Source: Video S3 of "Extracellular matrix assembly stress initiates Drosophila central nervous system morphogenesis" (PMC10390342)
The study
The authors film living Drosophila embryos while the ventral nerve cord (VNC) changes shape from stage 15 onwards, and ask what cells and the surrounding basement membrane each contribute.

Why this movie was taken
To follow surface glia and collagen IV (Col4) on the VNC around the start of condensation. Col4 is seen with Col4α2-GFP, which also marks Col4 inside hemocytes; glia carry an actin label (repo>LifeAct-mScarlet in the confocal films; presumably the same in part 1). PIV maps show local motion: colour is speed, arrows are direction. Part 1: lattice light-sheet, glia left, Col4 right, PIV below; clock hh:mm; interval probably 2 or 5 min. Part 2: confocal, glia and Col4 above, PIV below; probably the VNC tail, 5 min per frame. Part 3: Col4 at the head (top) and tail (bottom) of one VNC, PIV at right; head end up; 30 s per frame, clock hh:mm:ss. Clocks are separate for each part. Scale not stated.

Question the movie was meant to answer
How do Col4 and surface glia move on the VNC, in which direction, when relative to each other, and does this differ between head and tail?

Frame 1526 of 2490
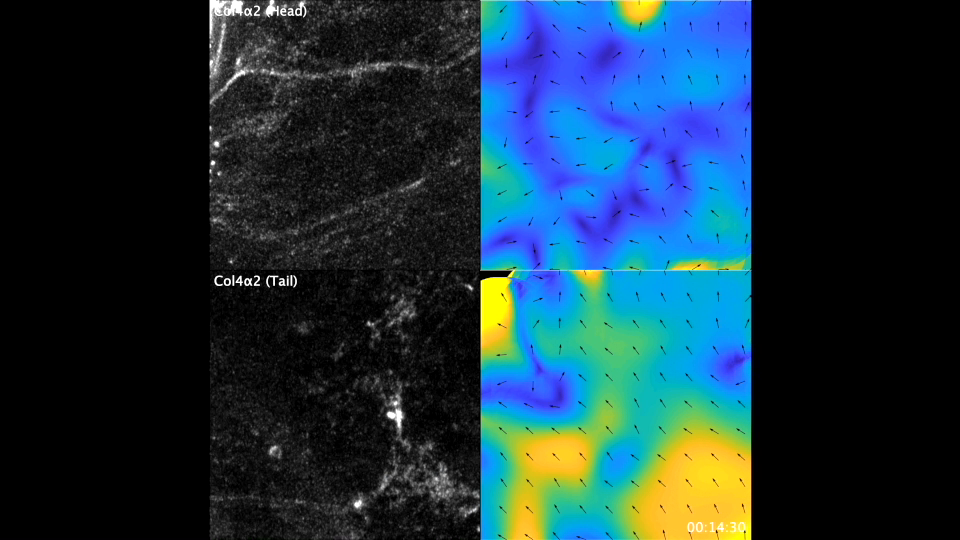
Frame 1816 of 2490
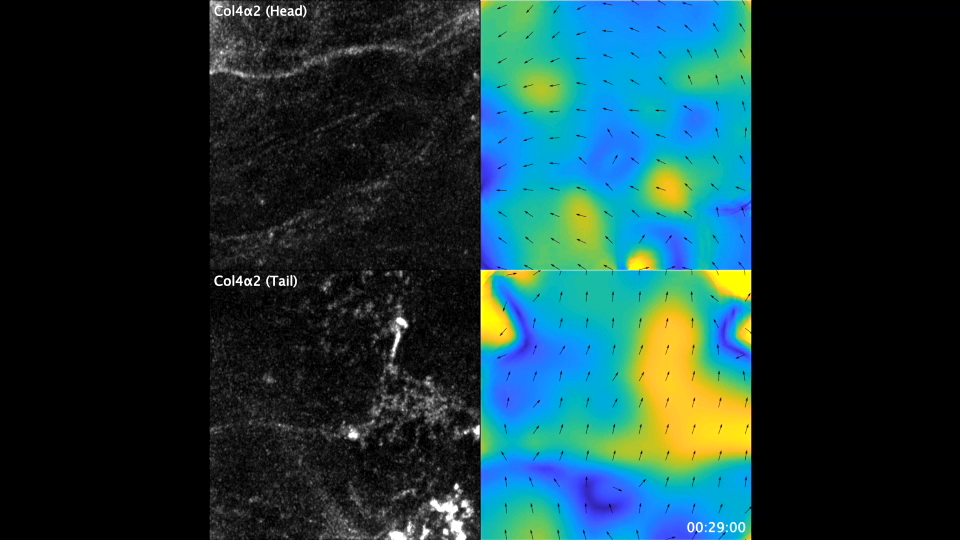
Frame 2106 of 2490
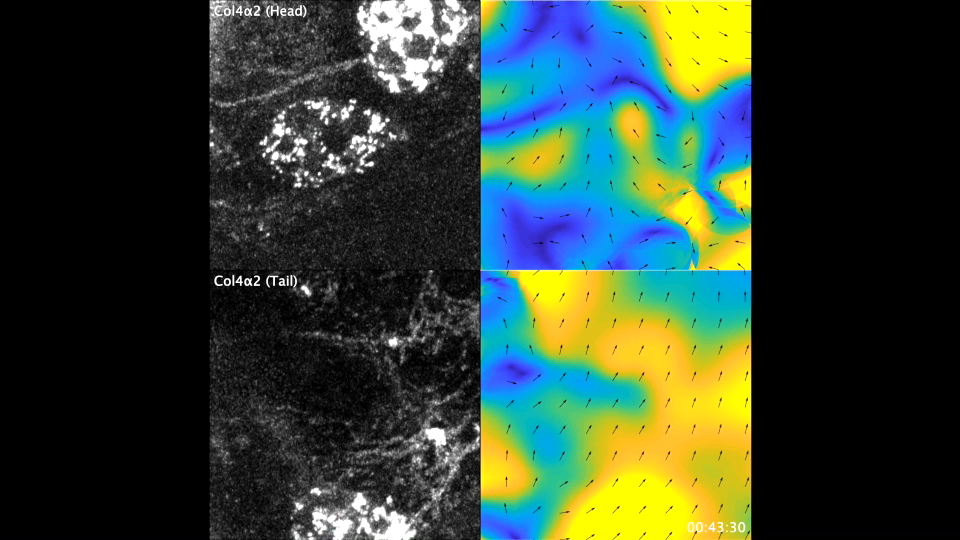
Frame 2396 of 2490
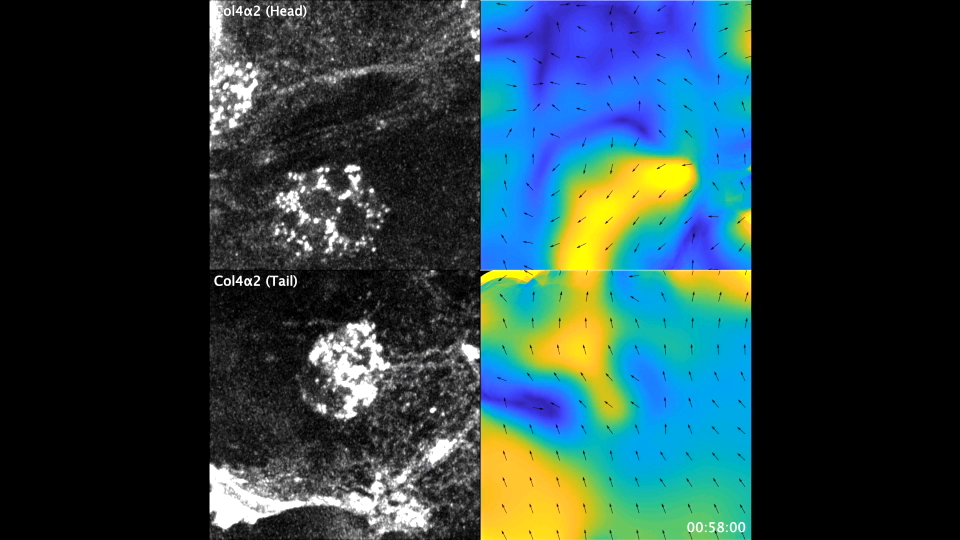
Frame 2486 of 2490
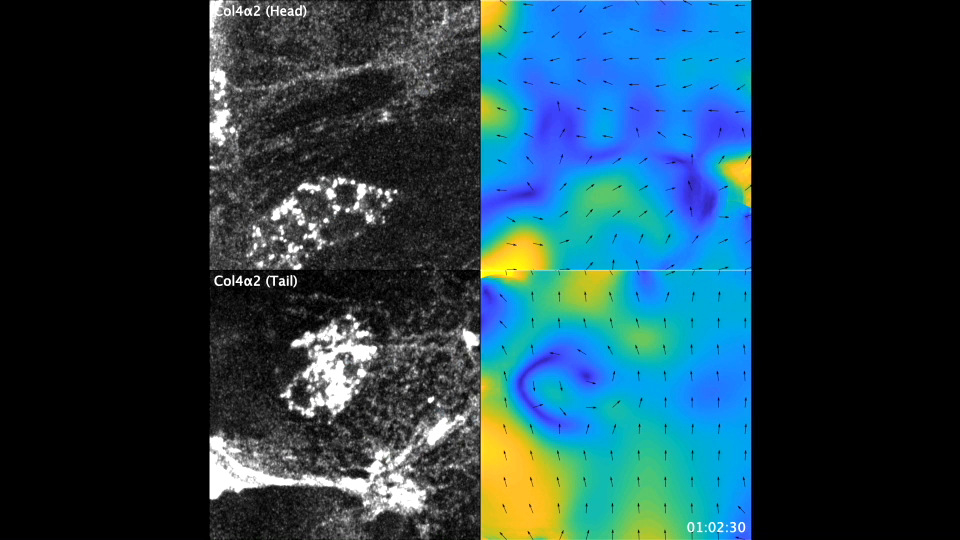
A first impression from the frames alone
A stretch of tail matrix travels without measurable shortening while the cord shortens elsewhere. Seen: both nodes move far headward, yet their spacing stays roughly constant until the first leaves view, while the head strand barely moves. Inference: strain along the cord is not uniform. This stretch may act as a stiff towed segment, with shortening concentrated farther forward or, late on, behind the second node. A model in which every segment contracts equally predicts that the spacing should fall.

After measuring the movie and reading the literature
Two tail collagen marks keep their spacing
In one fly embryo, two collagen marks near the tail of the shortening nerve cord travelled forward together for about 20 minutes and stayed the same distance apart in a flat projected view, but this was one of only three intervals measured and neither stiffness nor three-dimensional length was tested.

What could not be tested comes first. Part 3 is a flat projection, so the true length of the interval is unknown; stiffness and force were not measured; and the same nodes cannot be found in another embryo.

The observation itself is correct. Nodes A and B both moved about 90 px headward, roughly 12 um on an inferred scale, while their spacing changed by -0.3%. Over the full 22 min the slope was +0.055 +/- 0.065 %/min. Even shortening at the published average would give about -3.5%, so equal projected shortening is disfavoured for this interval. It is, however, one of three intervals in one embryo. The headward neighbour lengthened by 40% in 30 min; the tailward one was flat and then fell, -0.54 +/- 0.26 %/min overall. The claim is therefore limited to A-B.

Uneven strain has some outside support. In 2 of 3 other data sets the tail-most interval did not shorten: glial flow in a confocal film, where mid-cord stretches reached about 0.8 at 110 min and the last two 0.99 and 1.25 (method check), and the bleached stripes of Fig S4E, where the last interval was unchanged and the one ahead lost about 7%. In the third, the lattice collagen film, the last pillar pair fell to 0.64, as much as mid-cord.

Several measurements weaken any special role for the tail. Stripe interval 2-3 also hardly changed (-1%), the head-most pillar pair ended at 1.01, two mid-cord confocal stretches barely shortened in the first 50 min, and some tail stretches had shortened to 0.86-0.90 by 135-160 min.

Projection is a serious rival. In the lateral film tail tilt dropped from about 33 to 19 degrees, and about four degrees of flattening would hide the expected shortening. A temporary pause is another. 'Stiff' and 'towed' are untested, and the paper describes less collagen at the tail and cites a head-to-tail stiffness gradient.

The best reading, about 45% likely, is that this stretch shortened little in this window while shortening took place elsewhere, with flattening contributing. The paper reports uneven motion and plots stripes that imply uneven strain; only the node spacing is added here. Reference 12, possibly with strain maps, was not available. Three-dimensional or arc-length tracking of marks in several embryos would settle it.

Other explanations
1. Projection masks real shortening (~45% that it alone could account for the flat spacing; overlaps with the main explanation). For: lateral tail tilt falls ~33 to ~19 degrees between 10 and 110 min, and projected length rises more than path length (1.41 against 1.25); 30 to 26 degrees would hide 3.5%. The 40% lengthening of N1-A is hard to credit as pure stretch. Against: path length in the lateral film also shows no shortening of the last stretch, but that is another embryo and another tracer.
2. Brief pause in an interval that shortens over hours (~35%, overlaps with the main explanation). For: B-C flat then falling, A-B itself -0.31 then +0.1 %/min; lattice P7-P8 ~0 %/min in two 50-frame windows, then -0.29 (noisy). Against: last stripe interval flat for 30 min, penultimate confocal stretch near 1 for 100 min.
3. Stiff, towed segment (~5%). Not tested. Against: the headward neighbour lengthens in projection; the paper reports lower Col4 at the tail and cites a head-to-tail stiffness gradient.
4. Tracking or display artefact (<5%): overlays on target, residual SD ~2 px.
5. Nodes slide over tissue or are remodelled (~10%): untested.

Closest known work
PMC10390342 (opened; source): nearest opened paper. Same film; uneven motion and bleached-stripe fiducials already imply uneven strain. What is left as new is only the node-spacing measurement for three tail intervals.
PMC9905486 (opened, passages): calls condensation 'bidirectional and oscillatory' and reports internodal distance of axonal nodes in puc mutants; no tail Col4 strain in the passages read.
Source reference 12 (oscillatory condensation, independently contracting elements; cited): not returned by searches, NOT opened; may already contain strain maps.
PMC5714436 (opening of abstract only): hemocyte-delivered basement membrane; no strain.

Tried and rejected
Automatic head-strand ridge: captured by hemocytes. Strain from PIV colours: saturated at the tail. Automatic midline in the confocal film failed; centreline set by eye. Short-window pillar strain in the lattice film: 1-2 px noise on 30-50 px intervals cannot resolve 4%. Part 2 looked at; midline Col4 saturates late, not measured. Reader's idea that shortening is 'farther forward': the next interval in the field lengthens, so within this film it is not supported. Earlier wording that the far tail as a whole shortens little was dropped because B-C and the lattice film speak against it.

